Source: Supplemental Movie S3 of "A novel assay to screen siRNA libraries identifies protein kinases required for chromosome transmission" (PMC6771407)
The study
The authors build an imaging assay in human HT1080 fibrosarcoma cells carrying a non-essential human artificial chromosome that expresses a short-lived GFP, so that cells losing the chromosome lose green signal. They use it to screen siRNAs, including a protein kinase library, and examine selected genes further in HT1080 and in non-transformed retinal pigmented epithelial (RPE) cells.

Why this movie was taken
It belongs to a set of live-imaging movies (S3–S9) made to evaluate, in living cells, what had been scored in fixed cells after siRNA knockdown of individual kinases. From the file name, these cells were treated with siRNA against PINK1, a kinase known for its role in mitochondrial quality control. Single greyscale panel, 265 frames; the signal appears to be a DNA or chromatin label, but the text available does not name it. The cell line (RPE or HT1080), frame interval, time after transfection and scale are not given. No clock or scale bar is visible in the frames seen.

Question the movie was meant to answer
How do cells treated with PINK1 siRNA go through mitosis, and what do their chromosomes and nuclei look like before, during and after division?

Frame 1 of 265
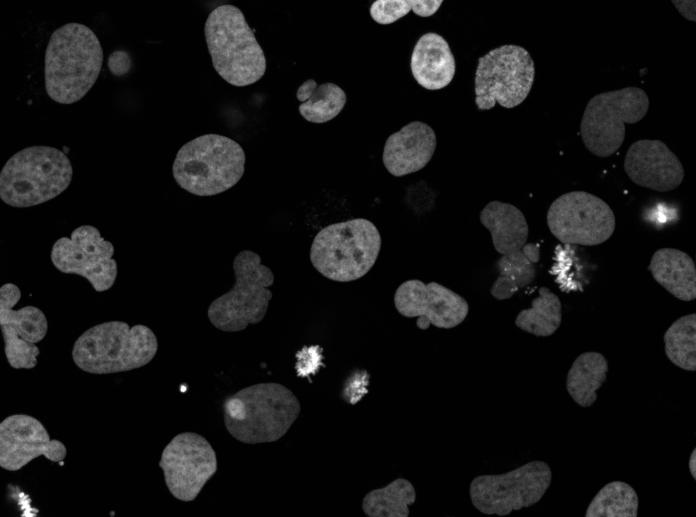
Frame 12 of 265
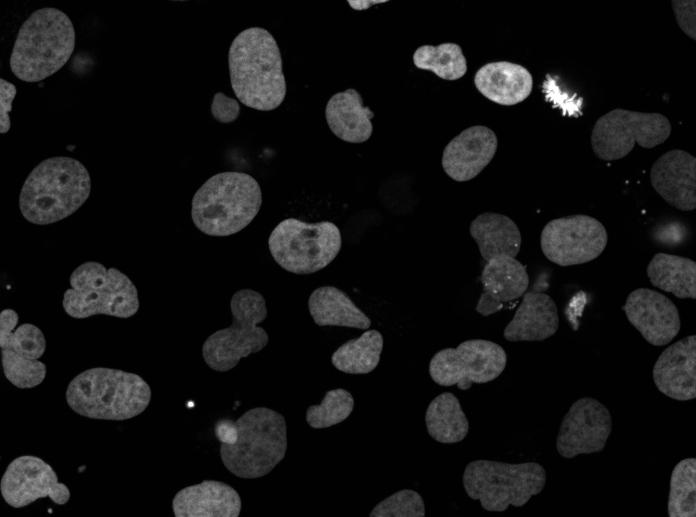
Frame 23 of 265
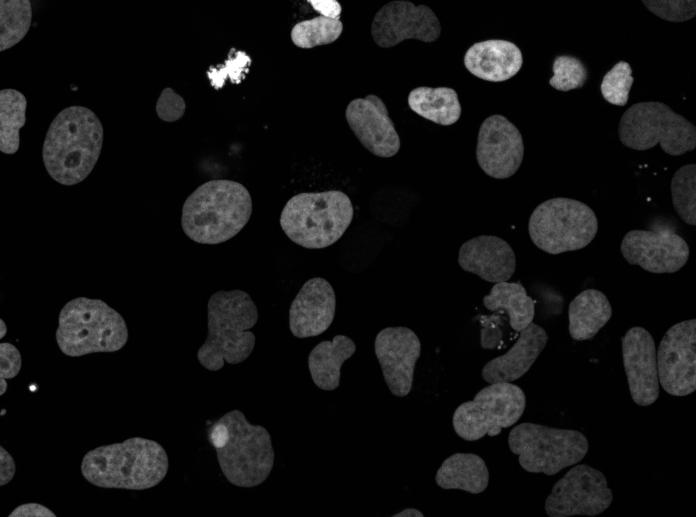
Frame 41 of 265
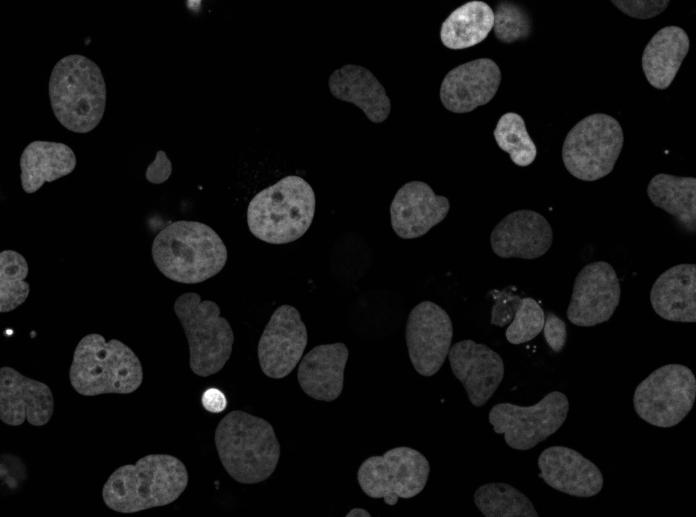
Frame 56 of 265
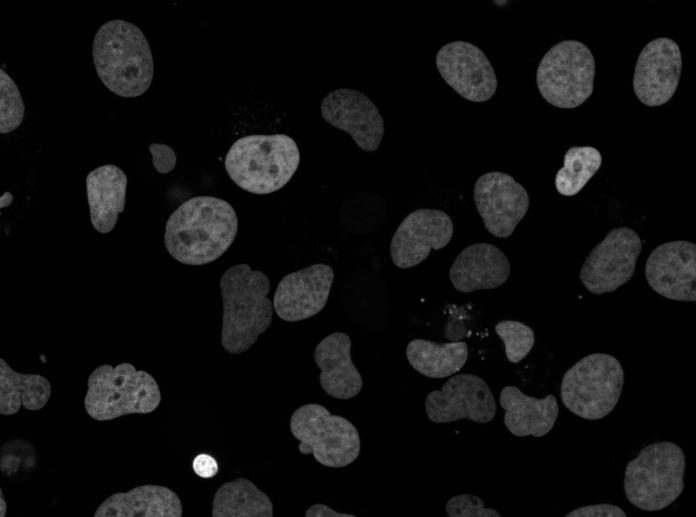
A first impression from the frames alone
Division resets a long-lived lobed nucleus. Seen: one dim nucleus can be followed on the sampled frames from frame 1 to 166 with scalloped or multilobed outlines throughout, then it condenses as an arc (170), makes a plate (174) and separates cleanly (182). Its daughters are initially notched, then simpler and smoother by 197-204, with no recreation of the mother's many lobes by 219. Inference: the lobing was probably stored in the envelope, lamina or cytoskeletal arrangement and lost when the envelope was rebuilt, rather than imposed by the genome or by defective chromosomes. The notes say shape did not block alignment but do not join the whole lineage or the reset.

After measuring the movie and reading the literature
Lobed nucleus divides, giving two smoother nuclei
In one of one fully followed case, a human cell whose nucleus stayed lobed, in changing ways, for 166 frames divided cleanly into two cells with smoother nuclei, which did not regain the lobes in the 83 frames that could be watched.

What was not tested comes first. Only one heavily lobed mother was followed through division, no envelope or cytoskeleton label exists, and the daughters could be watched for 83 frames against 166 for the mother. The cause is therefore inference.

The observation itself holds. Overlap tracking keeps one dim nucleus from frame 1 to 166. It condenses as an arc, closes into a ring, forms a plate and separates into two clean-looking sets by 182. Mother solidity has a median of 0.866 over 159 usable frames. The daughters have medians of 0.958 and 0.968 over 69 and 49 usable frames, with no return of heavy lobing by the end. Daughters of three smooth mothers in the same movie had about 0.94-0.98, so these two fall in the ordinary range. They are not perfectly smooth, and notches are visible late.

The interpretation holds only in part. The lobes were not simply stored: solidity rose to about 0.94 around frames 51-56, then fell to 0.73-0.83 around 101-136. Continuing forces on a soft or slack envelope probably contributed. Re-formation of the envelope remains the most economical reason for both daughters changing together, at about 0.6. Youth and small size are the main rival: lobes might return with growth. Equally large smooth mothers show that size is not enough to make lobes, but do not test slow return.

The claim that defective chromosomes were not responsible is also untested, because the lobes predate the movie. In another lineage, a smooth mother (0.981) divided with lagging chromosomes and one daughter became lobed (0.854) and stayed so. This was one of four smooth mothers with usable daughters, and the only one of these with visible laggards. It is an association in one cell.

There was no clean repeat in five other movies. The S8 candidate merged with neighbours and looked rounder before mitosis, which speaks against the reading. An S9 candidate was not checked by eye. Other lobed nuclei were not seen to divide. No PINK1 effect can be claimed.

The source text read and Figs 6 and 7 report bridges, micronuclei and mitotic errors, not this lineage; Figs 1-5 and 8 and the supplements were not seen. The nearest opened paper already proposes that mitotic breakdown resets abnormal nuclear shape, for blebs. What remains is one additional, unusually complete lineage of a whole lobed nucleus.

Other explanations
1. Cell-cycle age or size: daughters (about 2000-2500 px) are young and small, mother (about 3000-4100 px) older. For: no daughter reaches mother size, so slow re-lobing remains possible. Against: smooth pre-mitotic mothers of about 3700 px have 0.96-0.98. Probability as main reason 0.25. 
2. Interphase fluctuation unrelated to division. For: rise to 0.94 and relapse. Against: no sustained smooth spell in 159 usable frames; two daughters agree. Probability 0.1. 
3. Wrong mother, segmentation or viewing angle. For: merges, neighbour contact, single plane. Against: matching shape and dimness frame by frame at 160-170. Probability 0.05. 
4. PINK1 knockdown as the cause of lobing: cannot tell. Fractions of objects below 0.93 solidity were S9 7%, S4 15%, S3 20%, S8 21%, S5 31%, but they count merged nuclei, area limits differed slightly, there is one field each, and S9 is a 408-frame series with different display. TAOK1 was inspected only by eye.

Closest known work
Nearest opened: PMC13761373 (passages). NLS-GFP time-lapse in MEFs and HT1080; about half of MEF blebs, and blebs in more than 75% of HT1080 nuclei, last until mitosis; authors suggest full breakdown and reset restores shape. Same: abnormal interphase shape lasting to mitosis, reset proposed. Left as new: only that a whole-nucleus lobed form, in one cell, was followed through division into both daughters. 
PMC13672370 (opened, passages): RPE-1 H2B time-lapse with solidity in G2 and next G1; shape similar across normal diploid division, mitotic slippage gives lasting variable microtubule-driven deformation. Differs: starts from normal nuclei; its 'similar before and after' is for cells not selected as lobed. 
PMC13327547 (opened, passages): progerin nuclei become lobulated after division. Opposite direction. 
PMC10308086 (opened, two passages): nuclei rounded just after mitosis, deforming later. This alone could predict smoother daughters. 
PMC6548778 (search abstract only): peroxide during mitosis alters nuclear shape.

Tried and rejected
S8 possible repeat, not counted: the notched mother (mostly 0.86-0.94 in frames 1-61) merged with neighbours at many frames from 91 to 115, so shape before division is unmeasured, and by eye she looked large and rounder at 97-103, before mitosis; that goes against a reset at mitosis. Daughters were 0.96-0.99 and 0.92-0.98 from frame 154. 
S9: an automatic track with median 0.895 ended at frame 202, with candidate daughters of 0.943-0.948 and 0.959-0.972; dim, not checked by eye, not counted. Another S9 mother of 0.963 had a candidate daughter of 0.895 in only 3 frames. 
S3 smooth-mother division at 195 had a daughter below its mother (0.977 to 0.947-0.958). A population test of inheritance failed because most divisions lacked clean mother and daughter tracks. Lobed nuclei in S4, S5 (track 1-265) and S8 (track 29-184) were not seen to divide. A lobed S5 nucleus in prophase near 243 was not followed to completion.

